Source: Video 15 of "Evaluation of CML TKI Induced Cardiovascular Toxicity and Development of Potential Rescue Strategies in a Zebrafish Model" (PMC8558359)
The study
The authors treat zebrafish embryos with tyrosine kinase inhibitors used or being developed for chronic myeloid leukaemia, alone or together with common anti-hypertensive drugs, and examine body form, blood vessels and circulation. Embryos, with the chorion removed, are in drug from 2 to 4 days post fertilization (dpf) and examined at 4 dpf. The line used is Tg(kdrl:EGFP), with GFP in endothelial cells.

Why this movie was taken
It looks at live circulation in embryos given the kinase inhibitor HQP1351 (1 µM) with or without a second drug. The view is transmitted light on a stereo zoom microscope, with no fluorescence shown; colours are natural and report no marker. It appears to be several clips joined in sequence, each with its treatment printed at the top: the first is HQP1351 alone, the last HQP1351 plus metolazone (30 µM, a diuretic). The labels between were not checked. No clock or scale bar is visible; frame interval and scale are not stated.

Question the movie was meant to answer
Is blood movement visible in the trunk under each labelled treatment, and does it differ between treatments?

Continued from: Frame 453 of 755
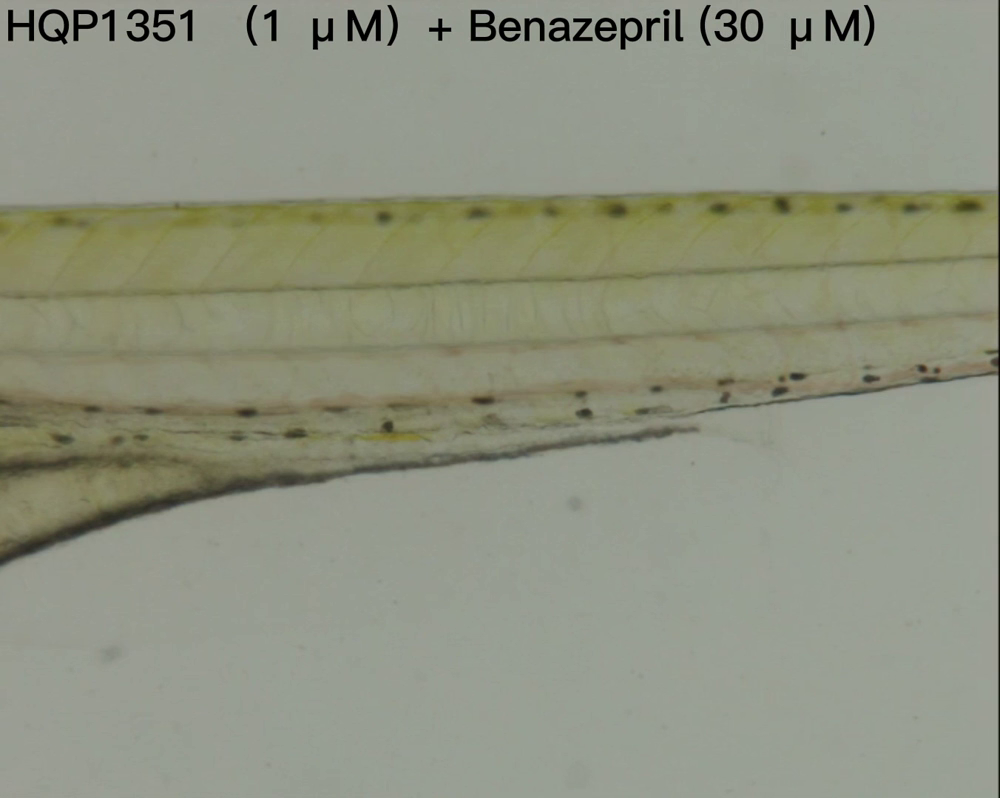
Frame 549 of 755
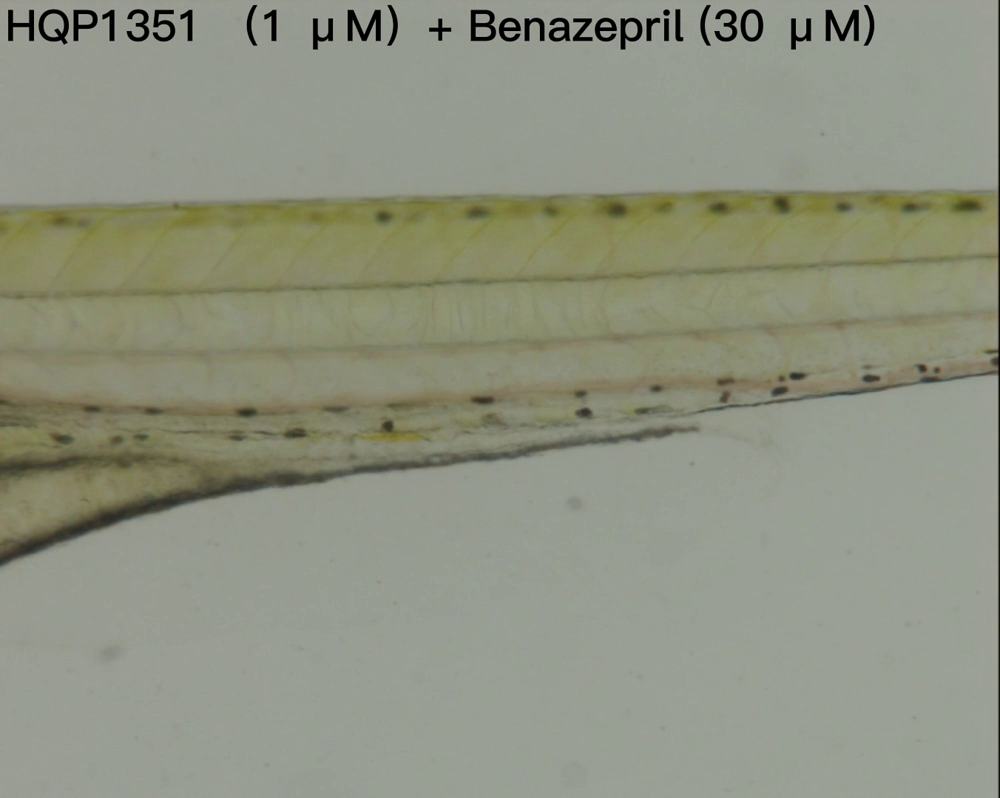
The embryo given HQP1351 plus benazepril is circulating blood: red cells stream toward the heart in the vein and tailward in the aorta. In the vein, patches of cells take roughly 35 frames to pass one somite length in the tail and about 15 in the trunk. The aorta's fainter, slightly uneven tint changes as groups of cells pass tailward, most clearly toward the tail.

Small vessels are also perfused. Several intersegmental vessels, mainly toward the tail, flicker along their length as cells pass, and fine vessels near the gut show similar traffic. Blood therefore reaches the muscle and gut as well as the main vessels.

The stronger venous tint need not mean pooling. A wider vein with slower flow holds more cells per unit length than the aorta carrying the same traffic. The melanophores, gut and remaining yolk hold position, so neither muscle nor gut movement explains the moving patches, and the body cavity shows no fluid shift. Flow under this ACE inhibitor contrasts with its absence under HQP1351 alone, but one embryo each leaves a drug effect unproven.

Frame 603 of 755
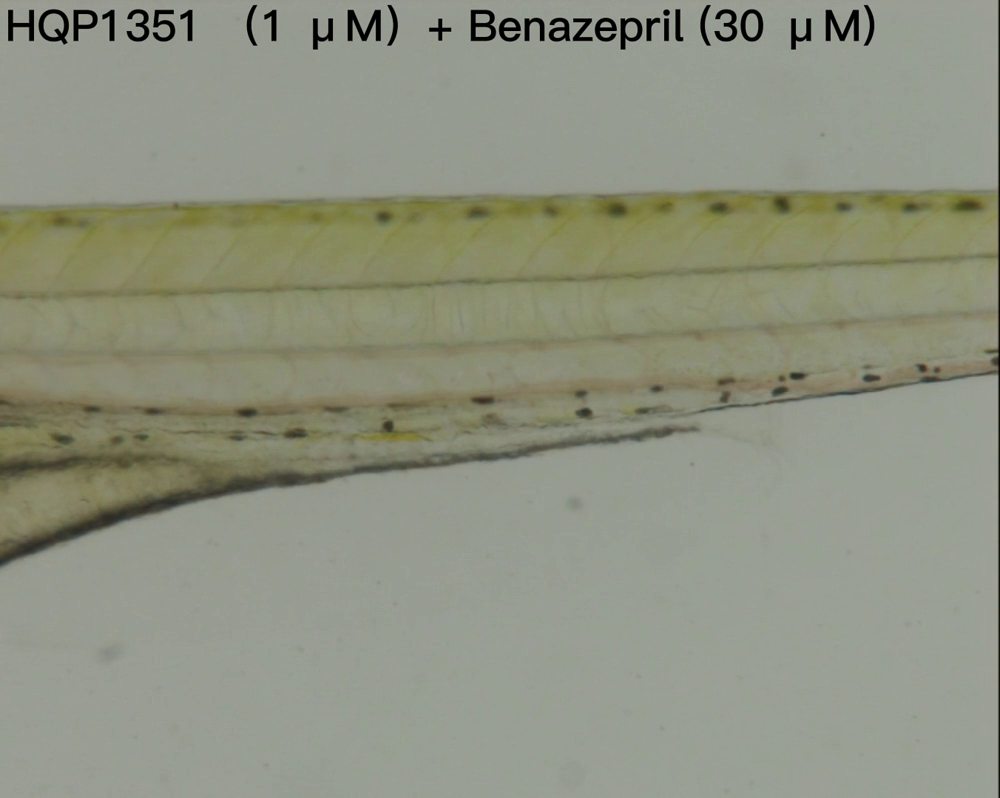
The embryo given HQP1351 plus benazepril keeps circulating blood at about the same rate to the end of this run. Red-cell patches still move toward the heart from tail to trunk, and the aorta still carries fainter groups tailward. The tint neither builds up nor drains although its cells are moving, so inflow and outflow are balanced.

Several intersegmental vessels between the aorta and vein flicker with passing cells, including some nearer the yolk. These small branches matter for the reading: a vessel narrowed or left unformed by kinase inhibition would not carry cells, so at least part of this embryo's intersegmental network formed an open lumen and connects to the main circuit. The movie cannot show whether every segment did.

Fine vessels by the gut also keep their traffic. The clip therefore supports working circulation with benazepril, while any benefit of ACE inhibition still rests on a comparison of single embryos.

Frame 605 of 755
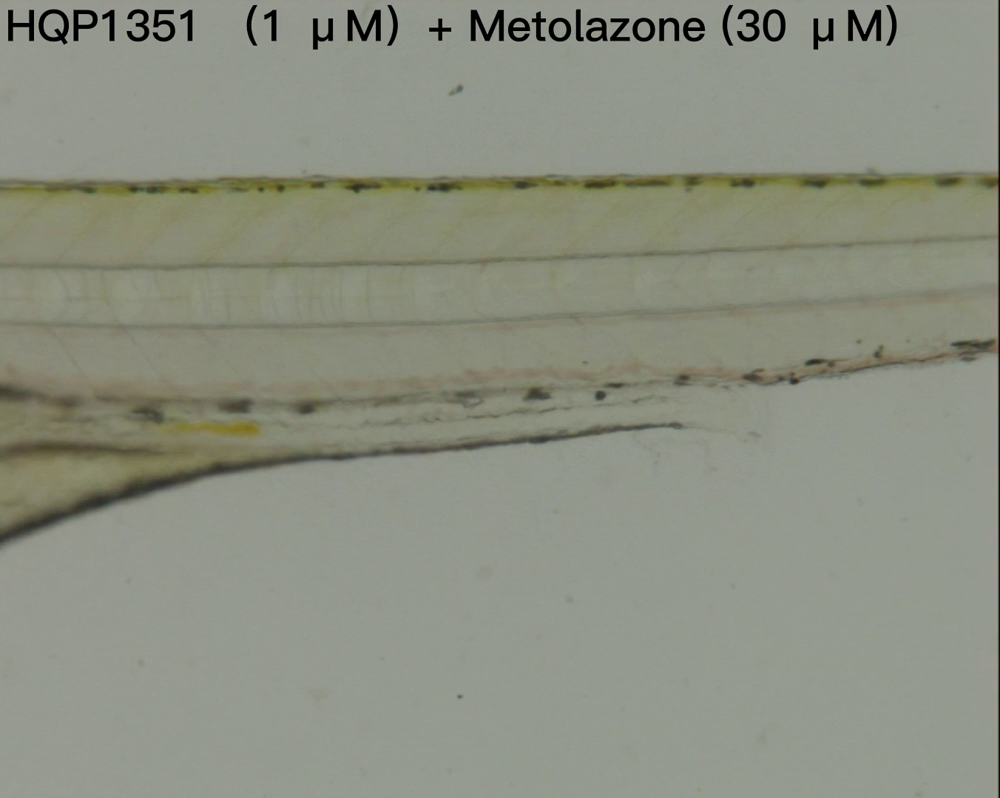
This is a fifth embryo, now given HQP1351 plus metolazone, so the change is between animals. Metolazone blocks sodium-chloride cotransport in the mammalian distal tubule; in freshwater larvae it could also act on related transporters in skin ionocytes.

This embryo too carries red cells: a haemoglobin tint follows the main vein along the ventral trunk and past the vent. The trunk part looks scalloped and patchy, as separate clusters of cells would, with fixed tissue relief a possible alternative. The aortic tint under the notochord is faint toward the tail and barely resolvable nearer the yolk, so arterial filling may be sparse.

A tinted vein under a drug that does not target angiotensin signalling weakens my earlier guess of a benefit specific to that pathway. Yolk remains as a tapering wedge, and the narrow space around the gut gives little sign of oedema. Whether the venous patches move will test for flow.

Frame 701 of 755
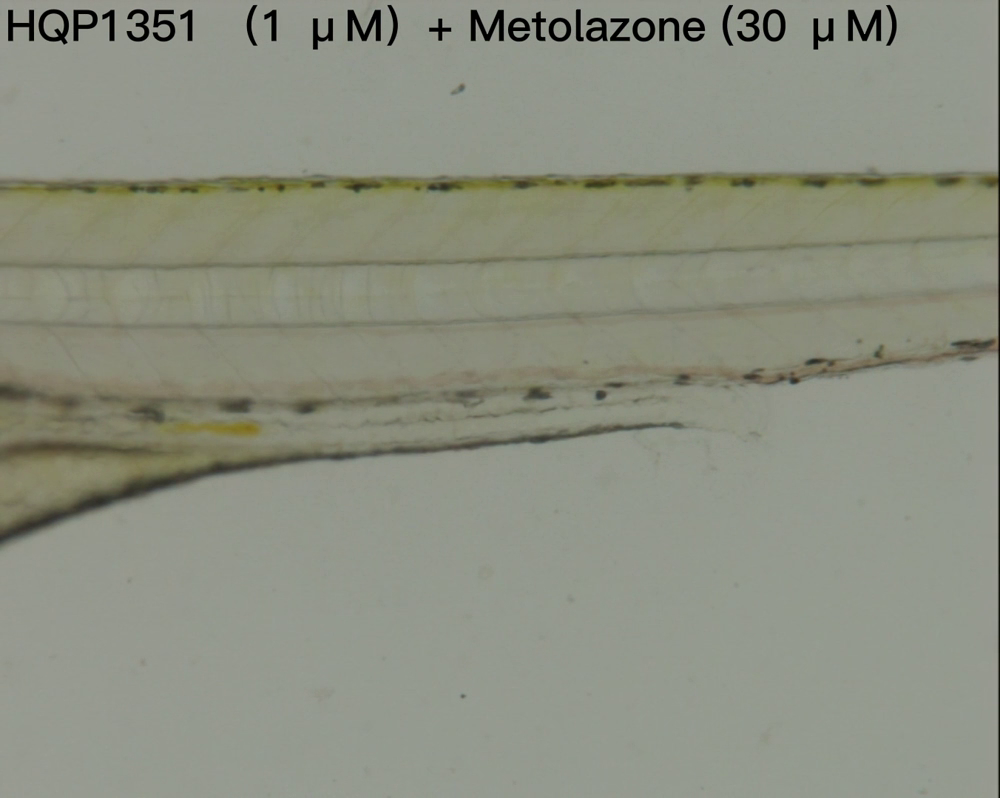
The embryo given HQP1351 plus metolazone is circulating blood: the patches of red cells in its main vein travel steadily toward the heart. In the trunk vein single patches can be followed over several somites, each taking about 20 frames to pass one somite length; in the tail vein they move more slowly, at roughly 50 frames per somite length. The scalloped, patchy tint is thus made at least partly by separate clusters of cells that keep moving and being replaced.

The aorta carries cells as well. Its tint is faint, but patches beneath the notochord move tailward, most clearly around and beyond the vent. A few intersegmental vessels flicker as cells rise or fall through them, so blood reaches some dorsal branches.

The tint shows no lasting gap or build-up past the vent, where the caudal vein continues into the trunk, so the vein neither drains nor congests. The gut's yellow content, the yolk wedge and the space around the gut do not change, giving no sign of fluid gain or loss on this short timescale; that says little about a diuretic effect built up over days. Flow accompanies a drug outside the angiotensin pathway, which weakens the guess of a benefit specific to that pathway.

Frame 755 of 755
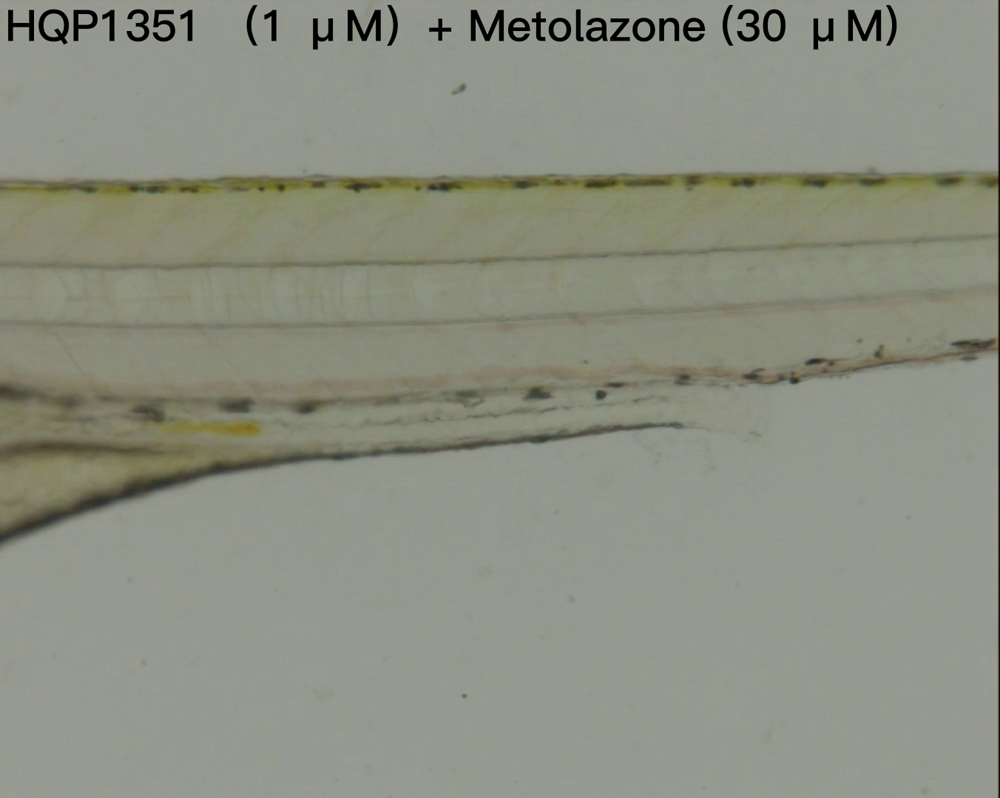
The embryo given HQP1351 plus metolazone keeps circulating blood to the end of the movie. Red-cell patches still travel toward the heart along the main vein, at about the same pace as before, and fainter groups move tailward in the aorta. A few intersegmental vessels continue to carry cells. The outer contour of the vein stays broadly the same while the cells inside it move, as expected of a steady stream in a vessel of fixed shape.

Across the movie, all four combination embryos have moving blood, with flow toward the heart in the vein, whereas the HQP1351-alone embryo has no detectable movement. The partner drugs may therefore help preserve circulation, perhaps by easing cardiac or vascular load or fluid retention. Because they include two angiotensin receptor blockers, an ACE inhibitor and a diuretic, a shared route such as lower load or lower exposure to HQP1351 is as plausible as any one target. With one embryo per treatment this remains a guess; the difference in visible flow between these animals is clear.

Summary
In a 4 dpf zebrafish the heart drives red cells tailward in the dorsal aorta and back through the caudal and posterior cardinal veins. Here haemoglobin's natural tint reports red cells, and their displacement reports flow. The movie shows five embryos in sequence, one per treatment, timed by frame number because no clock is given.

With HQP1351 alone (frames 1–149), the embryo had no resolvable blood column and no moving blood. It kept a deep yolk and a wide clear space beneath the trunk, probably oedema. Its only clear local movement was a fold of gut wall ahead of the vent, which shifted slowly between about frames 35 and 75.

Embryos also given valsartan (151–299), azilsartan (301–451), benazepril (453–603) or metolazone (605–755) circulated blood throughout their clips. Red-cell patches moved toward the heart in the vein and, more faintly, tailward in the aorta; with azilsartan the aortic movement was barely detectable. Cells also passed through intersegmental vessels, most widely with valsartan and benazepril, in fewer with metolazone, and not reliably with azilsartan. These embryos had less yolk and generally less sign of oedema, although azilsartan left some clear space around the gut. Somites and body axis were orderly in all five. HQP1351 may impair pumping, vessels or red-cell supply, and the partner drugs may lessen this, but the movie does not identify the mechanism.

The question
Yes, the movie answers it for these five embryos. Blood movement is visible with valsartan (for example frames 153–247), azilsartan (305–397), benazepril (455–549) and metolazone (607–701), and it continues to the end of each clip. It is not detectable with HQP1351 alone (1–149), where the vessel region changes no more than nearby muscle; a few single cells out of focus could still be missed.

The treatments therefore differ clearly in visible flow. This fits protection by the partner drugs, but one embryo per treatment and softer focus in the first clip leave rescue unproven. The study's DMSO control embryo (Supplementary Video 1) shows venous flow toward the heart, so its loss is not normal at this age. Speeds should not be compared between films, because frame rates are not stated.

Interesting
1. In all four combination embryos, red cells move faster in the trunk vein than in the tail vein: about 10–20 frames per somite length against about 30–50. The caudal vein may be wider, or tributaries may add blood on the way forward. The difference is clear; its cause is a guess. Measure kdrl:EGFP vessel widths and red-cell speeds in the same animals, with DMSO siblings.

2. The embryo without visible flow also kept the most yolk and probable oedema, yet its gut wall still moved. Larval tissue can probably survive for a time on oxygen from the water, so a living trunk does not imply circulation. Ponatinib, a related inhibitor, stopped blood flow in zebrafish with weakened pumping and without clots (PMC9570146). Film the heart, and count gata1:DsRed cells, to separate pump failure from red-cell loss.

3. Pigment and yellow gut content do not track circulation. HQP1351 inhibits KIT (PMC6815454), and kita mutants have few ventral-stripe melanophores (PMC1781495), but these embryos have many ventral melanophores, and the DMSO embryo also lacks an obvious lateral stripe. The sparse lateral stripe is therefore probably not a drug effect. Yellow gut material appears with azilsartan, benazepril and metolazone, but also in the study's ponatinib plus macitentan embryo, where no flow was detected. It is probably bile, drug or pigment and not a readout of rescue. Test with bile tracers, and measure HQP1351 in tissue, since shared benefits across drug classes could reflect altered exposure.

